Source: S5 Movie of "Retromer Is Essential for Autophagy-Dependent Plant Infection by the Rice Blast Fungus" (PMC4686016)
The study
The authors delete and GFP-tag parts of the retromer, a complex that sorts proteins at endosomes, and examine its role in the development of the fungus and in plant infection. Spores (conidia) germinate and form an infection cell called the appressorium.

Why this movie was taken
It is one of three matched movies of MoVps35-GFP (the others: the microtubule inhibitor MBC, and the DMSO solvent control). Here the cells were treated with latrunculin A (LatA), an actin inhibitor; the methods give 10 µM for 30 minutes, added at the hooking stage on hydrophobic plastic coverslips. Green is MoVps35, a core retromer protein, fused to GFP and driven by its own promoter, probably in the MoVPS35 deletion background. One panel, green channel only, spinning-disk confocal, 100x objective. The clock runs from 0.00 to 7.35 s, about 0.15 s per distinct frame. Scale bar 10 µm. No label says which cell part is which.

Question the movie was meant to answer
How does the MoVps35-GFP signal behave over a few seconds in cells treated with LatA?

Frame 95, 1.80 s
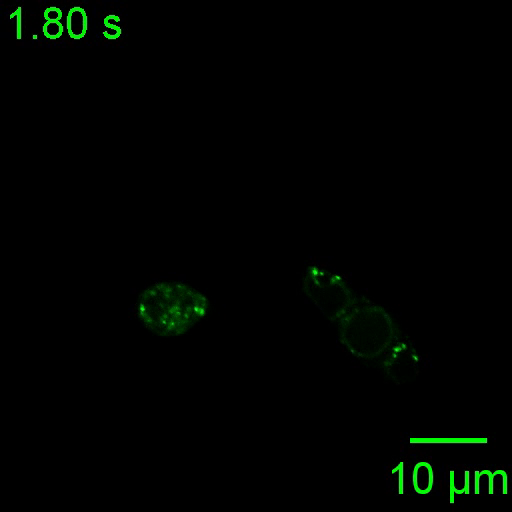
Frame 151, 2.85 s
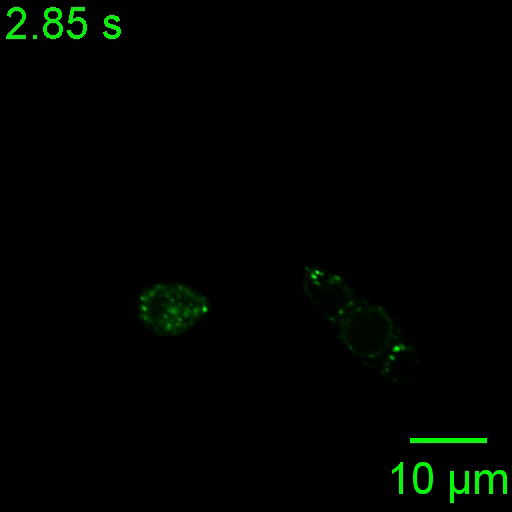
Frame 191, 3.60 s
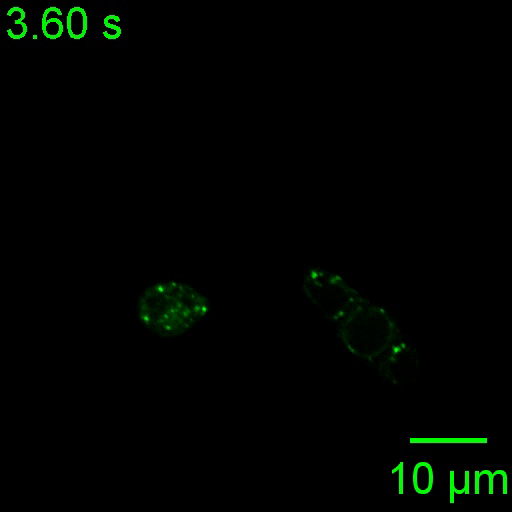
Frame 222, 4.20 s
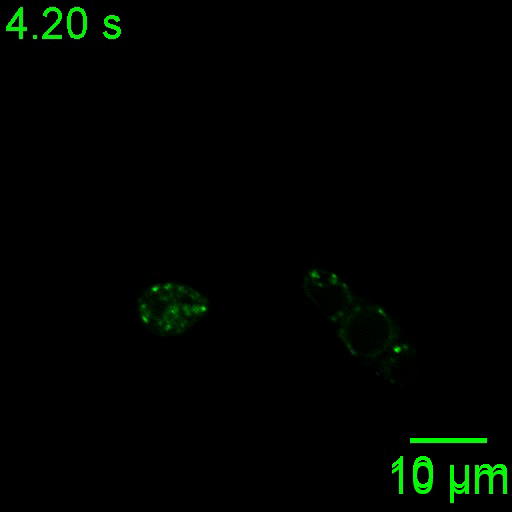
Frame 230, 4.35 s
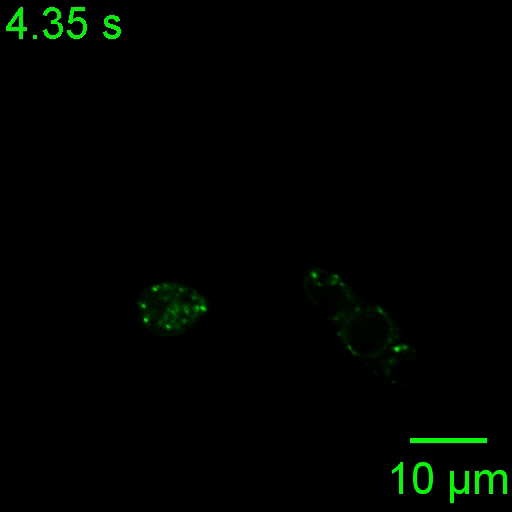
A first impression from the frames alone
A retromer punctum seems to shuttle between two stops on one rim, faster than known endosome motors. Seen: the far-edge site is occupied at 1.35-1.80 s, empty from 2.10 s, and occupied again from about 4.65-4.80 s, after the neighbour of the parked spot stretches outward at 4.50 s. It is empty again at 6.45 s, when the neighbour beside the parked punctum is brighter. The parked punctum stays throughout. The notes estimate apparent steps of 5-7 µm/s, above the roughly 2 µm/s cited for Ustilago endosomes. Inference: the stretched form suggests a retromer tubule that extends from a fixed compartment and recoils elastically, or a spot carried on the vacuole membrane, rather than a motor-driven vesicle. Loss of F-actin might make such stretching easier. Two separate puncta alternately entering focus remain possible.

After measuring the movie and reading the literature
Retromer spot hops along vacuole edge
In one actin-inhibited rice blast spore, a bright retromer spot hops inward and later outward along a probable vacuole edge at about 5-7 µm/s; the authors' own figure already marks the inward hop, and the stretched look is what motion blur would give.

What could not be shown comes first. Neither a motor, nor microtubule dependence, nor an effect of actin loss follows from these movies: a strict detector finds 1 hop in the LatA conidium, 1-2 in DMSO and 0 in MBC, one conidium each, none above shuffled frames.

What is seen is two fast hops in mid-path and a further return, in one cell. A bright MoVps35-GFP punctum sits at the far edge of a dark, probably vacuolar, compartment at 1.35-1.80 s, passes an intermediate position at 1.95 s, and reaches the neighbour of a parked punctum at 2.10 s. A punctum moves out again at 4.35-4.65 s, rests until 6.30 s, and is back at 6.45 s. Steps are 6-8 pixels per 0.15 s, about 5-7 µm/s, with drift of half a pixel at most. The two brightest mid-path frames of 50 both fall on these transits. The trackers miss the inward hop.

The 'two-stop shuttle' needs narrowing. Far-rim signal precedes any visit to the neighbour; the far stop differs by about 1 µm between visits; extra signal at the neighbour lasts about one frame. From 2.25 to 4.35 s the spot cannot be followed, so two objects are possible.

The tubule reading is not supported. The 3.0 by 6.1 pixel shape at 4.50 s is about what motion would smear if exposure was close to the frame interval (inferred), and the spot is compact at rest. No link is detected while it rests 1.0-1.5 µm away. Parked fluorescence falls 23% as the spot emerges, but a distant cell falls 27%, so budding has no specific support.

The source paper already shows the main event. The LatA panel of S8 Fig arrowheads this punctum, in this cell, at 1.65-2.10 s, and the text concludes that mobility needs microtubules and not F-actin. The DMSO movie has elongated moving spots too. Nor is the speed beyond known endosome motors: human endosomes reach about 8 µm/s in dynein-dependent bursts, though short fast passages also occur without microtubules, so speed alone proves nothing.

Verdict: observation largely right, interpretation unsupported. A discrete moving carrier is the simplest reading; motor drive is an inference. What is left as new is a speed value and a second excursion. Fast volume imaging with a vacuole marker, in many conidia per drug, would settle identity, tether and mechanism.

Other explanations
1. Retromer tubule that extends from the parked compartment and recoils: about 8%. For: elongation at 4.50 s. Against: no link above 5-18 grey levels while the spot rests 1.0-1.5 µm away; inward and outward hops similar in speed; no parked gain after either return. A tether below detection is not excluded.
2. Carrier budding off the parked compartment at 4.35-4.65 s (can overlap with the best explanation): about 10%. For: parked+neighbour falls as mid+far gains. Against: parked falls 22.8% across the event, but the upper cell, far away, falls 26.6%, the lower-left rim 18.3% and the middle-cell rim 13.4%, so the fall is not specific.
3. Separate puncta alternately in focus: about 12% for the hops, since mid-path positions are seen; about 50% that the 2.10 s and 4.35 s spots are different objects.
4. Passive carriage on vacuole membrane, or diffusion: about 10%. Parked and neighbour spots stay within about 2 px during the hops; no membrane marker.
5. Codec, drift or stage artefact: under 3%; the published stills show the inward hop.

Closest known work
Nearest: PMC4686016 (source; opened): same cell, punctum and times for the inward hop. Left as new: only speed values and one more excursion of a spot of uncertain identity.
PMC3167862 (opened): GFP-Rab5 endosomes in HeLa and RPE cells; dynein-dependent bursts up to about 8 µm/s; some 0.5 µm passages reach 6 µm/s without microtubules; segments under 3 frames excluded as possible recoil or stitching. Same speed range, so 'faster than known endosome motors' is wrong; organism and marker differ. It also means that a short fast hop does not prove a motor.
PMC2714578 (opened): mammalian retromer SNX5/6 bind dynactin; SNX6 structures move both ways with fission and fusion.
PMC7814966 (opened): MoVps35 as fast-moving puncta near FM4-64 vacuolar membranes in M. oryzae; no speeds in passages read.
PMC9802684 (opened): Aspergillus early endosome transport by dynein and kinesin-3; speed values not in passages read.
PMC4148197 (opened, a check, no match for my terms; abstract): bidirectional endosome motility in filamentous fungi.
PMC5349785: not available.

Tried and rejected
Codec duplication and drift: rejected as causes. First tracking run: threshold printed as 0.0 and spots over-detected through a filter error, discarded. Corrected tracker: finds the 4.35 s hop, misses 1.80-2.10 s, run counts below or near shuffled null. Stricter isolated-hop detector: LatA 1 (null 1.0-6.1), DMSO 1-2 (null 9.3-15.7), MBC 0 (null 0.6-2.3) over three thresholds; the drug comparison is therefore not established by my counts. Shuffling destroys slow continuity, so this null is harsh, but it is the one available. Elastic tether: no link at rest. Budding by fluorescence balance: fails its control region.

